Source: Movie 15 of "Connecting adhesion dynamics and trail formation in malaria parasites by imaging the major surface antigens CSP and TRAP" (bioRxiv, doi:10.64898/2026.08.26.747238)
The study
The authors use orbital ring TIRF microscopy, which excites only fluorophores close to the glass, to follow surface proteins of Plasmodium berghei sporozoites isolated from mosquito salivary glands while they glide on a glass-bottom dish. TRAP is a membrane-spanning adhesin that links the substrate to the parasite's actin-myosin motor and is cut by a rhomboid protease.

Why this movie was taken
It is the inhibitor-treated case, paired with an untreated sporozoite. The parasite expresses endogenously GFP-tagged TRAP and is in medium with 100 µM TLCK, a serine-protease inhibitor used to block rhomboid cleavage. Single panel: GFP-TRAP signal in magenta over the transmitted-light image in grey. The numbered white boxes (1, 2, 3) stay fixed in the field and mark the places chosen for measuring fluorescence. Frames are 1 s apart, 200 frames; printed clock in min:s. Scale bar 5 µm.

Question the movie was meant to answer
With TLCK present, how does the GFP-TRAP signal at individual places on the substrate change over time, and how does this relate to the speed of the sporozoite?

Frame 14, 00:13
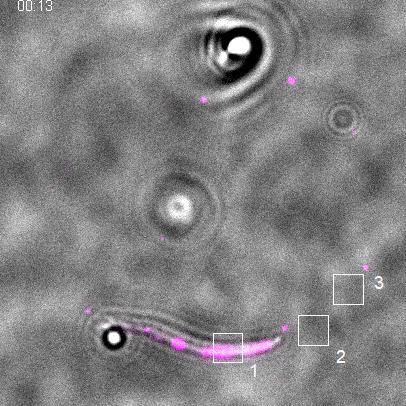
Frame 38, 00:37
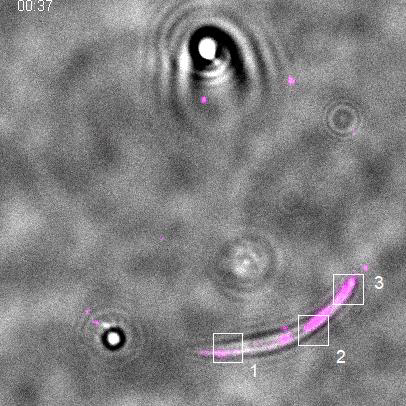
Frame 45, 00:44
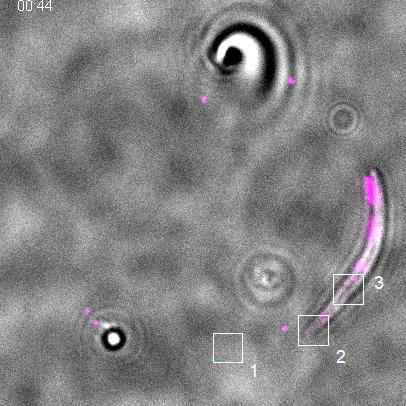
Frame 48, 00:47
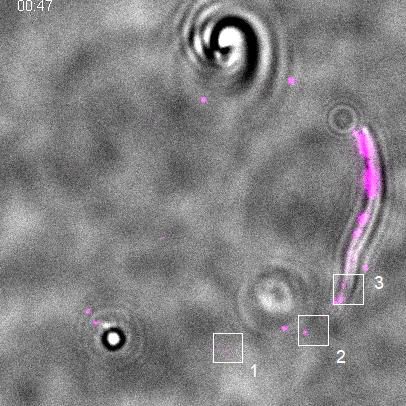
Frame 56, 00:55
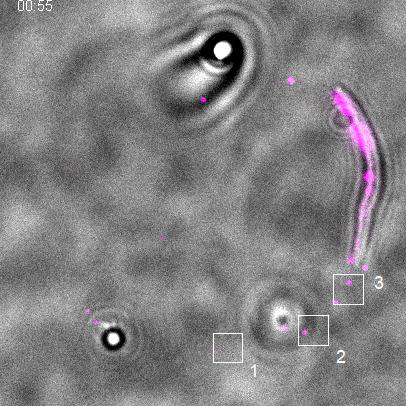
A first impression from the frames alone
The longest and brightest TRAP contact leaves almost no trail, while places passed by the tail in a few seconds keep puncta. Seen: box 1 lies under a broad, bright TRAP contact from about 00:08, through the whole 00:13-00:28 stall, until about 00:40, yet keeps only a bare trace. Box 2, where the tail sat briefly (00:45-00:47), and box 3, left at 00:47-00:55, keep discrete puncta. Dwell time and amount of TRAP overhead therefore do not predict deposition here; what happens at the tail end does. Inference: TRAP in the front and middle contact may not be firmly bound to the glass, or may detach reversibly, while retained TRAP is made mainly at the rear tip. If so, fluorescence at a box during contact and fluorescence after contact report different pools. With TLCK present, rear puncta could be torn membrane rather than cleaved TRAP. Three boxes in one cell cannot establish this.

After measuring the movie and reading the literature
Bright TRAP passage leaves little trail, mostly known
In one malaria parasite, a spot that lay under a bright adhesin signal during a 20-second pause kept only a faint smear, because most of that signal appears to have moved off with the cell; the authors already plot this and label the early bright peak as internal stores.

Limits first: this is one TLCK-treated cell, and no second TLCK GFP-TRAP cell was available, because Movie 13 proved to be the same recording as Movie 15. No raw intensities or internal/surface marker exist here.

During a pause the parasite held a bright GFP-TRAP band over box 1, then glided on. As displayed, box 1 drops from about 32,000 to about 450 units by frames 51-80, while box 2 keeps about 2,300 and box 3 about 3,700. The movie, however, is thresholded: Movie 13's grey panel shows faint track where Movie 15 reads zero. The authors' sums in Fig 6B give box 1 about 4-5 after deposition, box 2 about 3 and box 3 about 8-9. Scales may differ two-fold, so boxes 1 and 2 cannot be ranked. "Almost no trail" is overstated; box 1 does keep the smallest share of its peak, about 4% against 8% and 11%.

Most of the bright signal appears to leave with the cell. Two thirds of it is gone from box 1 while the cell still covers it, and the front GFP pattern shifts 134 px as the head moves about 133 px. The rear pattern follows the cell as well (132 versus 143 px), so this shows carriage but does not single out an internal front pool. Bleaching is not the cause: static puncta hold their signal. A slow decline during the near-still phase in Fig 6B stays unexplained.

The paper already gives the main reading. Fig S6A labels the first peak micronemal, and 9 of 9 example profiles in Fig S6B fall far below their peak. Untreated Movie 14 does the same in 2 of 2 measured boxes.

Does the tail set the residue? The three boxes and two puncta at the stall site suggest it: tail speeds were about 1.2, 0.8 and 0.3 um/s. Across 55 positions displayed residue falls with tail speed (rho -0.43; -0.29 without the stall site) and ignores integrated contact (-0.07). But in the less thresholded grey channel, 21 positions show contact +0.52, dwell +0.44 and tail speed only -0.33, not significant, and the largest residue follows a fast departure. The first reader's rule therefore fails to hold across measures. Rear sticking itself is known. That retained TRAP arises mainly at the rear tip, or is torn membrane and not cleaved protein, is untested.

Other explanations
These overlap, so probabilities do not sum to 1.
(a) Display threshold makes most of the box 1 versus box 2 gap: 0.4. For: faint track reads 0 in Movie 15; Fig 6B puts box 1 >= box 2. Against: uncertain scale between boxes; box 1 is a smear, boxes 2 and 3 are puncta.
(b) TRAP bound at box 1 detached reversibly in the stall: 0.2. For: Fig 6B declines ~30% while the cell is nearly still. Against: no direct sign; cell-to-glass distance could also change.
(c) Retained TRAP is made mainly at the rear tip: 0.1. Against: the paper follows substrate-fixed sites from front to rear (Fig 4C,H); by eye, Movie 13 shows rear puncta before the tail leaves.
(d) Residue scales with integrated contact: 0.25. For: grey rho +0.52. Against: displayed rho -0.07, and box 1.
(e) Bleaching as main cause: 0.05. Static puncta outside the cell do not fade over frames 1-40.

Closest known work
Nearest is the source preprint (opened): micronemal peak, plateau, rear rupture, CSP spacing versus speed. PMC3406075 (passages opened): TRAP cleavage mutants stick at the posterior, then disengage; TLCK blocks TRAP cleavage and gliding. Same: rear-pinned stall; differs: no live TRAP residue. PMC12884444 (passages opened): traction largest at the rear, peak-force drops precede speed peaks; differs: force, not deposit. PMC12583564: abstract only. Left as new: only a site-by-site comparison of TRAP residue with dwell, contact and tail speed in 1 cell, with mixed results.

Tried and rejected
Ranking residues by displayed sums (thresholded, clipped). Automatic tail tracking (jumped between puncta), replaced by hand-placed points. First cell-frame correlation (fit at search bound and script stopped), replaced by frame-to-frame shifts. Rear-part shift as a negative control: it did not separate rear from front. Movie 13 as replicate: same recording, crops out boxes 1 and 2. No control kymograph made.

